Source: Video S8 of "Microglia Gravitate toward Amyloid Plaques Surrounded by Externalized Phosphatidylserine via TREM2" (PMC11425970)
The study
The authors grow microglia from human induced pluripotent stem cells, alone, with iPSC-derived neurons or in brain organoids, and examine how PtdSer exposed by damaged neurons and the microglial receptor TREM2 relate to uptake of amyloid-beta (Aβ).

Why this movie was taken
It is part of the test of microglia carrying the Alzheimer's risk genotype APOE4 (ApoE ɛ4/ɛ4, CRISPR-Cas9-based line). In this assay, neurons were given 2 µM pHrodo-tagged oligomeric Aβ overnight, then labelled microglia were added and filmed by spinning-disk confocal for about 2 h. The view is an IMARIS 3D surface rendering: magenta, microglia (CellTracker Deep Red); blue, PtdSer (PSVue dye); red, Aβ (pHrodo, a pH-sensitive dye brighter in acid). Neurons are not listed in the colour key. The movie opens with a title card; written notes and arrows are the authors' additions. A clock is printed at lower right, reading 2:24:02.793 in the last frame, where the scale bar is 5 µm. The frame interval is not stated.

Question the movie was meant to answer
How do APOE4 microglia behave towards nearby PtdSer and Aβ over time, and do they take up Aβ?

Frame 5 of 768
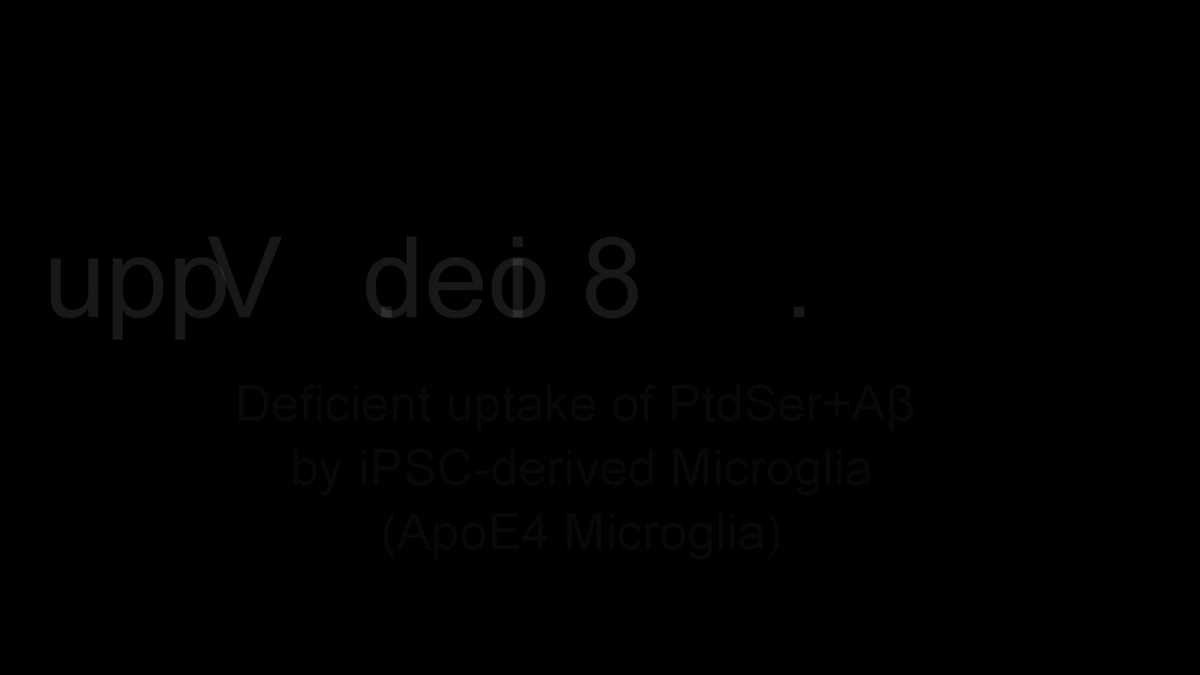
Microglia are the brain's resident phagocytes, and here human iPSC-derived microglia carrying two APOE4 alleles meet neurons loaded overnight with oligomeric Aβ. A healthy neuron's flippases keep PtdSer on the inner leaflet of its membrane. Damage, which Aβ oligomers can cause, lets PtdSer reach the outer face, where it acts as an "eat-me" signal. In other work, microglia read this signal through receptors including TREM2, then remodel actin to extend processes, enclose the target and pass it to acidifying phagosomes and lysosomes. ApoE is a lipid carrier that also binds TREM2, and APOE4 has been linked to altered lipid handling and weaker clearance in microglia, so a fault could lie in finding, gripping, engulfing or digesting the target.

PSVue will report exposed PtdSer, and pHrodo-Aβ brightens in acid. Because the neurons took up Aβ first, a pHrodo signal could come from neuronal endolysosomes; uptake by microglia requires the signal to move inside a CellTracker-labelled cell.

No cell is visible yet: the frame holds only the fading-in title card, which announces deficient uptake. That is the authors' conclusion, so the microglia's starting shape, their contacts and any Aβ already inside them remain unknown.

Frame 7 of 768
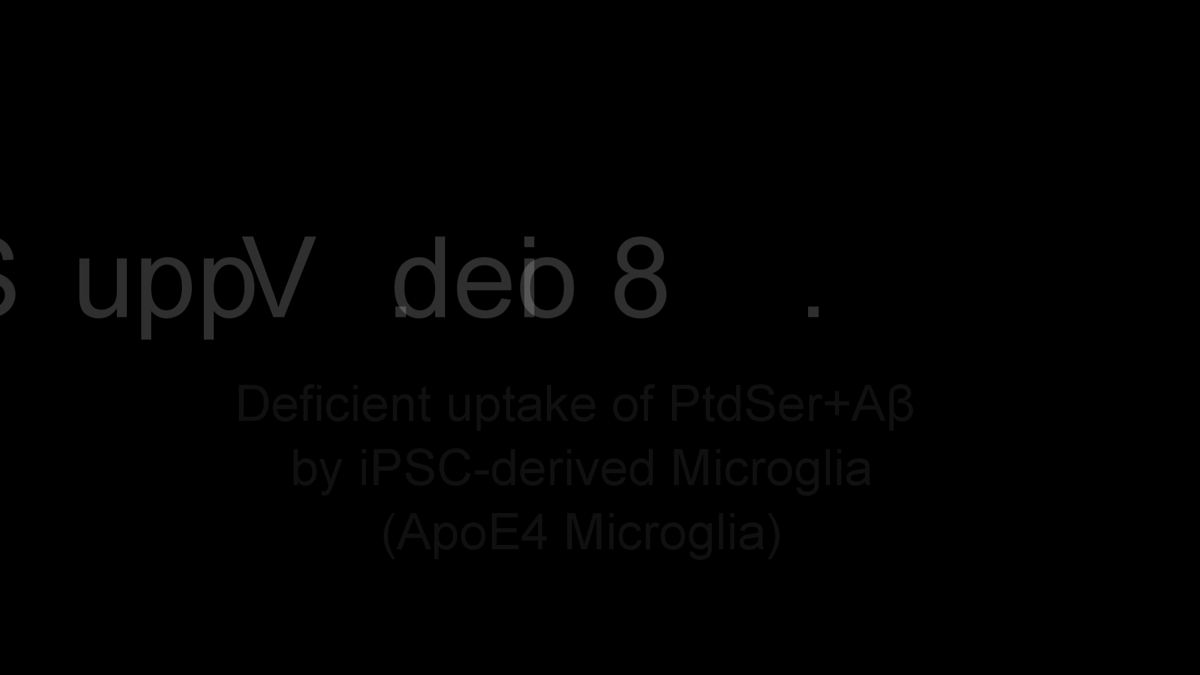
The microglia, exposed PtdSer and Aβ are still out of view: only the title card has brightened, so this interval says nothing about the cells and no biological time can be read from it.

The card's wording does sharpen what to look for. It names PtdSer and Aβ together as the cargo, which suggests the authors see Aβ being taken up along with PtdSer-bearing neuronal material, rather than as free oligomers. If so, a failing APOE4 microglion could touch PtdSer-rich debris yet leave both PSVue and pHrodo signals outside its CellTracker-labelled body. A fault in acidification would look different: PSVue-labelled material would enter the cell, but its pHrodo-Aβ would stay dim. Without a matched APOE3 cell in this movie, even a clear failure here could not by itself be pinned on the genotype.

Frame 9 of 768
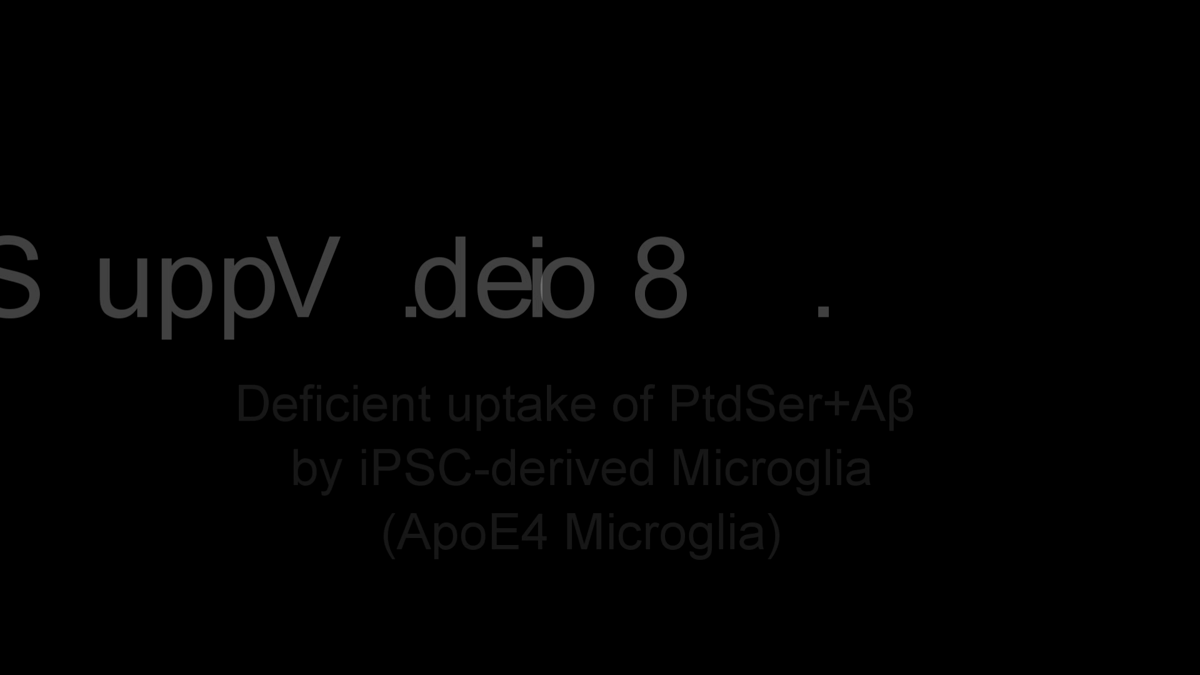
The APOE4 microglia and their targets are still hidden behind the title card, which only continues to fade in, so this interval shows no contact, engulfment or change in acidity, and the biological clock has not visibly started.

One earlier prediction needs tightening. I said cargo in a poorly acidifying phagosome would keep its pHrodo-Aβ dim, but a surface rendering usually draws only signal above a threshold, so such Aβ could be missing altogether. Aβ already sitting in acidic neuronal endolysosomes could instead start out bright and fade if it leaked into neutral medium, because pHrodo responds reversibly to pH. A lack of Aβ surfaces inside a microglion would therefore not prove failed engulfment. Whether PSVue-labelled material stays outside the CellTracker-labelled body will be the more direct test.

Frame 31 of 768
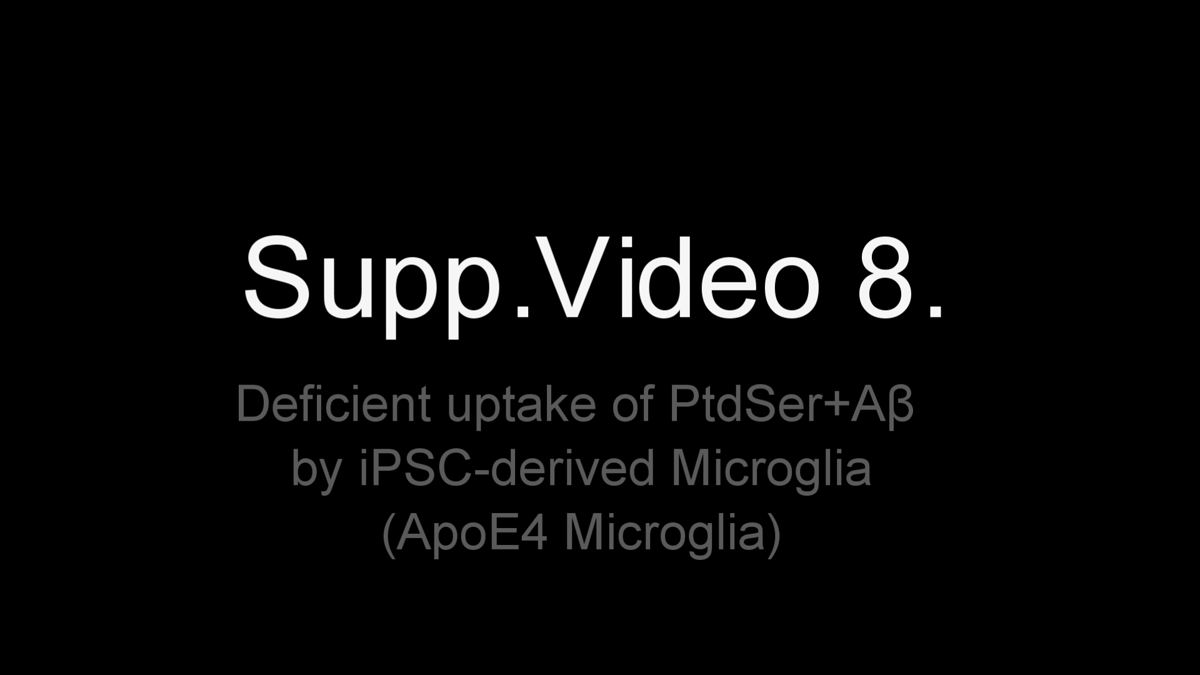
The APOE4 microglia remain out of sight while the title card assembles, so this interval shows nothing about whether they find, touch or engulf PtdSer-bearing material, and no experimental time can be read from it.

One caution applies to the test I proposed. PSVue binds exposed PtdSer on any cell, and in other work living phagocytes can expose some of their own PtdSer, so PSVue signal at a microglion's edge need not be neuronal debris. Nor would overlap in a single view show engulfment, because debris lying above or below the cell can look internal. More convincing uptake would be a separate PSVue-positive particle that meets a microglial process, becomes surrounded by it and then travels with the cell body. Repeated contact followed by separation would instead suggest that the cell can reach its target but fails to hold or enclose it.

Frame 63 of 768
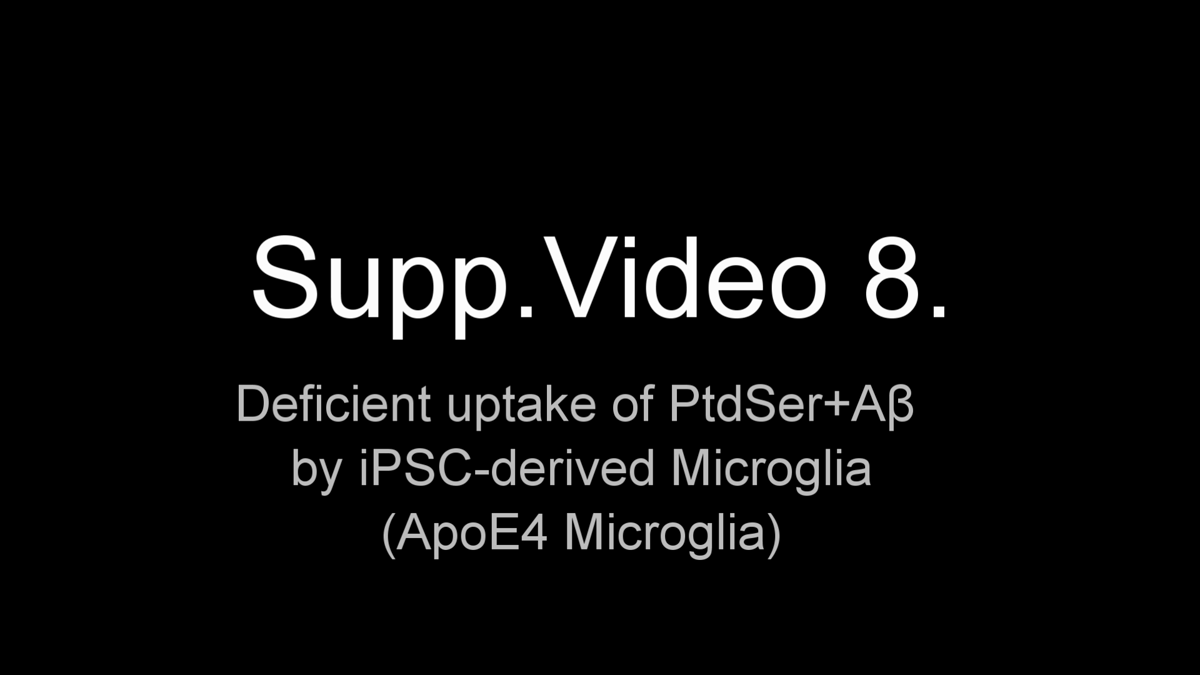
The APOE4 microglia have still not come into view: the title card is only continuing to brighten, so nothing about their movement, contacts or uptake can be read from this interval.

The length of the recording does set a useful limit on what a failure could mean. In other phagocytes, a cup usually closes around a small particle within minutes, and the new phagosome typically acidifies over minutes to tens of minutes. Larger cargo takes longer: in zebrafish, microglia responding to a killed motor neuron took on average 27 minutes to engulf its cell body completely (PMC4553390). A film lasting about two hours should therefore give a competent microglion time for several attempts, if it meets targets early. A cell that touches PtdSer-bearing material repeatedly without enclosing it would point to a fault in gripping or engulfment, while one that never meets any would say little. Slow digestion of Aβ, which can take many hours, would probably be missed either way.

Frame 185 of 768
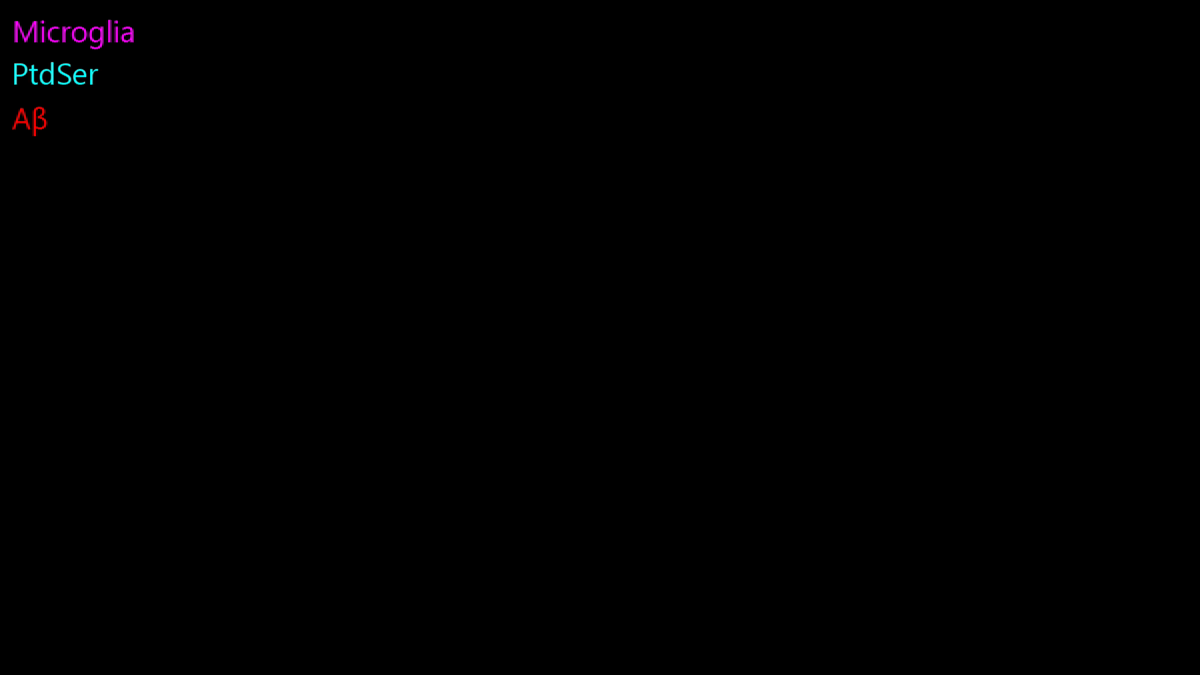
The APOE4 microglia are still not shown: the title card has given way to the marker key on an otherwise empty field, with no clock or scale bar. Since no signal appears for any marker, this is most likely a transition in the edited video, and it says nothing about whether microglia, exposed PtdSer or Aβ are present in the culture.

The key does limit how later behaviour can be read. It gives neurons no label of their own, so they should show only where they expose PtdSer or hold acidified Aβ, while intact neurites stay unseen. In other work, microglia also follow nucleotides such as ATP and ADP leaking from damaged cells, through P2RY12. A process that extends into apparently empty space could therefore be touching a healthy neurite or following a soluble cue, and should not be counted as a failed attempt to engulf PtdSer-bearing material.

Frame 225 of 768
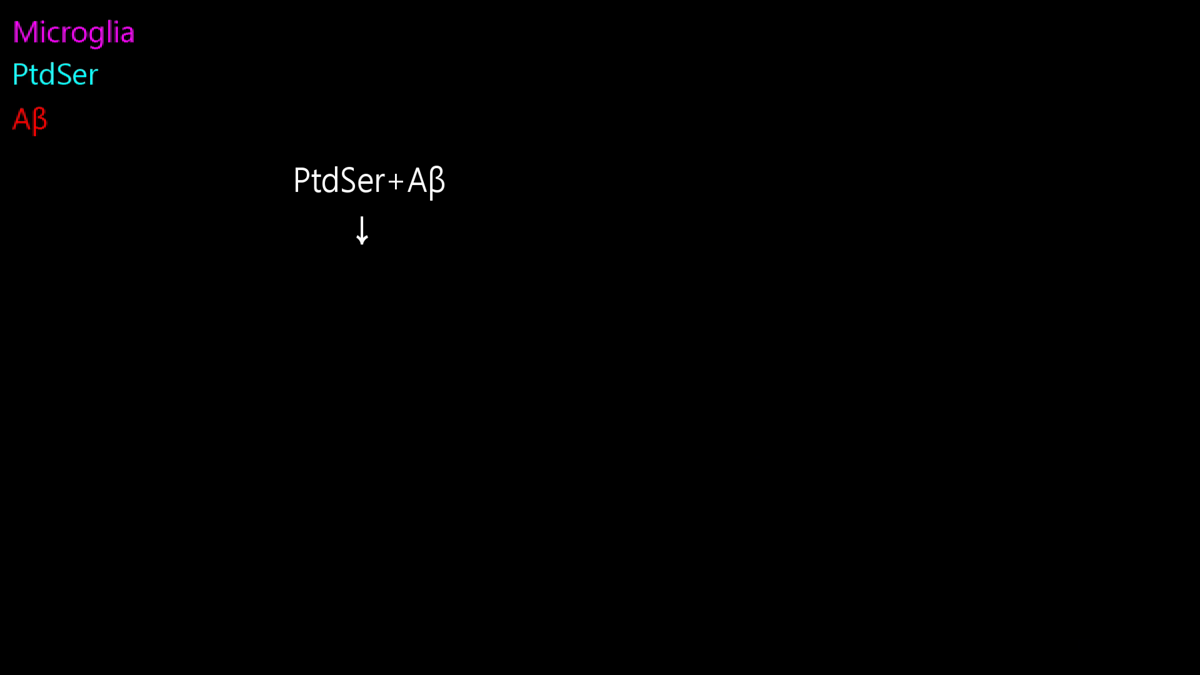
The APOE4 microglia and their targets are still not visible, so no contact or uptake can be read. The authors' "PtdSer+Aβ" arrow points at an empty field, which supports reading this as an editing transition; the label announces cargo that no signal yet shows.

If both markers do appear there, the pairing would need explaining, because they report different conditions. PSVue binds PtdSer on an exposed membrane face, whereas pHrodo-Aβ is brightest in acid. A damaged neurite or shed fragment could carry both if its surface has lost lipid asymmetry while sealed endolysosomes inside still hold acidified Aβ. Alternatively, Aβ could be stuck to the PtdSer-rich surface, since pHrodo is dim rather than fully dark at neutral pH, or PSVue could have entered a leaky dying cell and bound inner-leaflet PtdSer. In any of these cases, pHrodo signal present before a microglion arrives would not be evidence of microglial uptake.

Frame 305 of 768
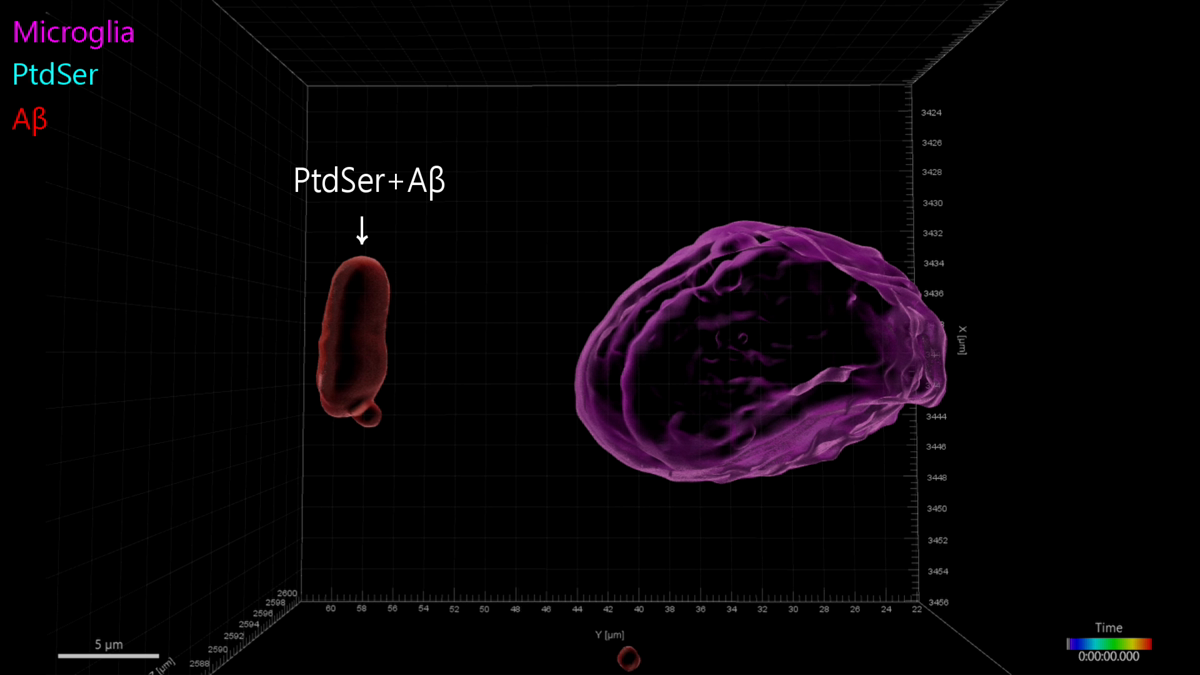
The APOE4 microglion begins the recording apart from its target. It is compact, about 18 by 13 µm, with a folded surface and no long processes, an amoeboid form common in newly plated microglia. Its broad side faces the target and its other end narrows, which may reflect front-rear polarity, but only movement can show that. The clock still reads zero, so the brightening is a fade-in rather than a cell response.

The target, about 8 by 3 µm with a small bud, already carries pHrodo-Aβ across a gap of roughly 9 µm. That signal therefore precedes any visible contact with this microglion, and probably comes from Aβ held in acidic compartments of a swollen neurite or neuronal fragment. The authors label it PtdSer-positive, but no separate PSVue surface is distinguishable, so its exposed PtdSer cannot be confirmed here. Engulfing something this long would need extensive membrane and actin remodelling. No clear Aβ surface is visible inside the microglion.

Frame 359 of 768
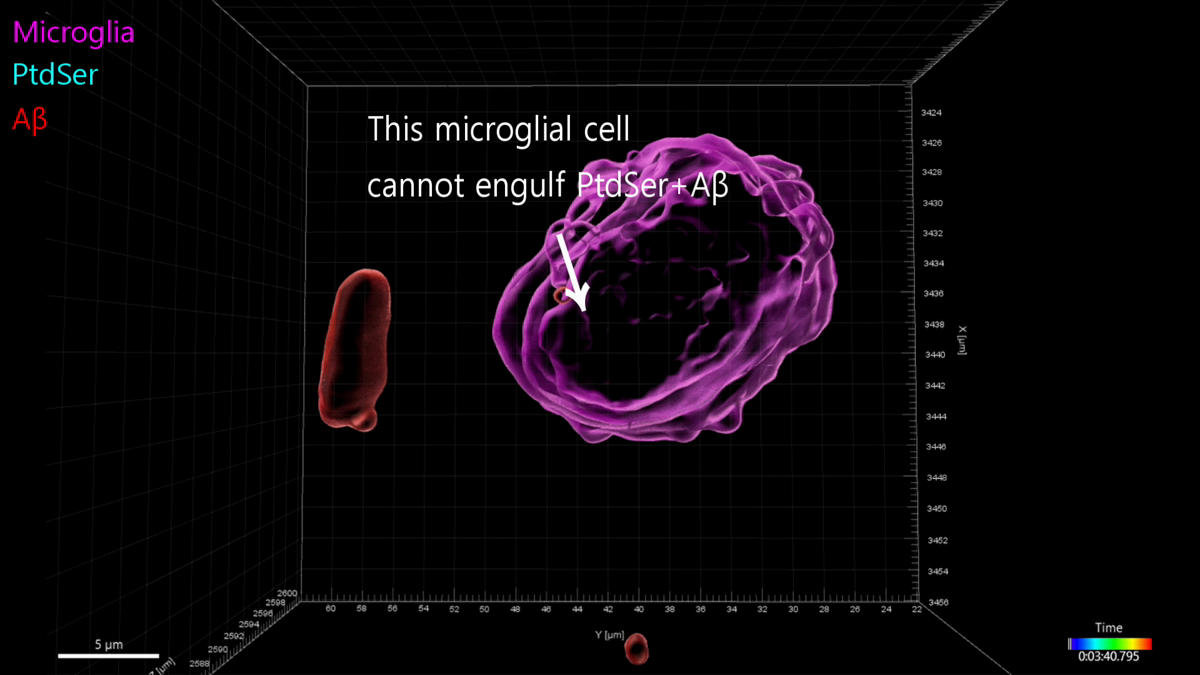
The APOE4 microglion is motile and moves toward the pHrodo-Aβ-bearing target: in 3 min 41 s its near edge advances about 4 µm, narrowing the gap to about 5 µm. Its tapered end draws in, so that end was probably the rear, as I suspected, with actin pushing the front and actomyosin contraction pulling up the tail. The target barely shifts, which argues against sample drift. The cell also moves sideways, so chemotaxis is not established. It rounds up and grows lobed ruffles or blebs along much of its margin, a sign of active cortical remodelling.

A pHrodo-Aβ spot, under 1 µm across, now appears at the near margin. It could be a small internalized particle, Aβ acidifying in an existing endosome, or debris stuck to or overlapping the cell. The authors' "cannot engulf" note comes before any contact with the large target, so this interval does not yet test engulfment of it.

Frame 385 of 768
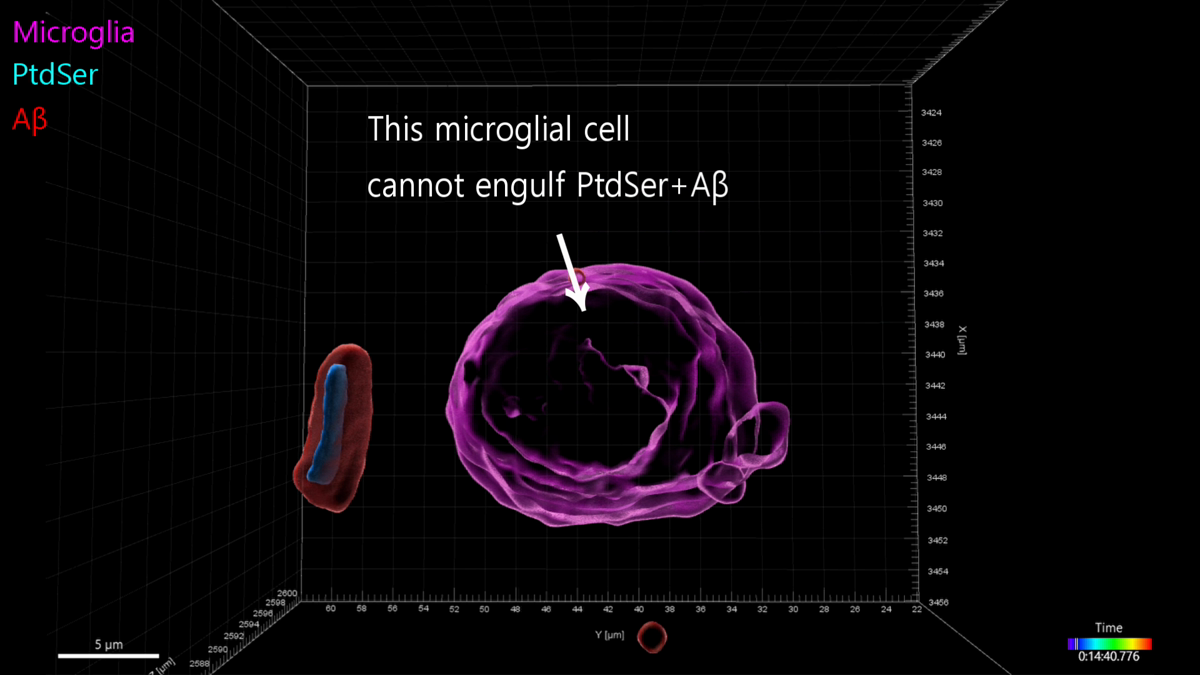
The APOE4 microglion slides past its target more than toward it. Over 11 minutes the gap narrows only from about 5 to 4 µm, with no visible contact, while the cell shifts more than 5 µm sideways. Most of that comes in the last few minutes, when its ruffled trailing side retracts sharply, probably by actomyosin contraction. Blebs persist on the side away from the target, and no phagocytic cup forms.

The target moves too, about 3.5 µm in the same sideways direction, and it starts by 7:21, when the cell has hardly shifted. Two small pHrodo-Aβ particles creep about 1 µm the opposite way, so field drift does not explain either movement. The target may belong to a neurite or another unlabelled cell that is itself moving, or be tethered to the microglion by something too thin to render.

One of the small particles is the spot I thought might be internalized. The cell body passes it, leaving it at the trailing margin, so it is more likely outside debris than stable phagosomal cargo.

A PSVue surface now appears within the target's pHrodo-Aβ outline, supporting the authors' label. Its sudden appearance could mean new PtdSer exposure, dye entering a leaky fragment, or signal crossing the rendering threshold.

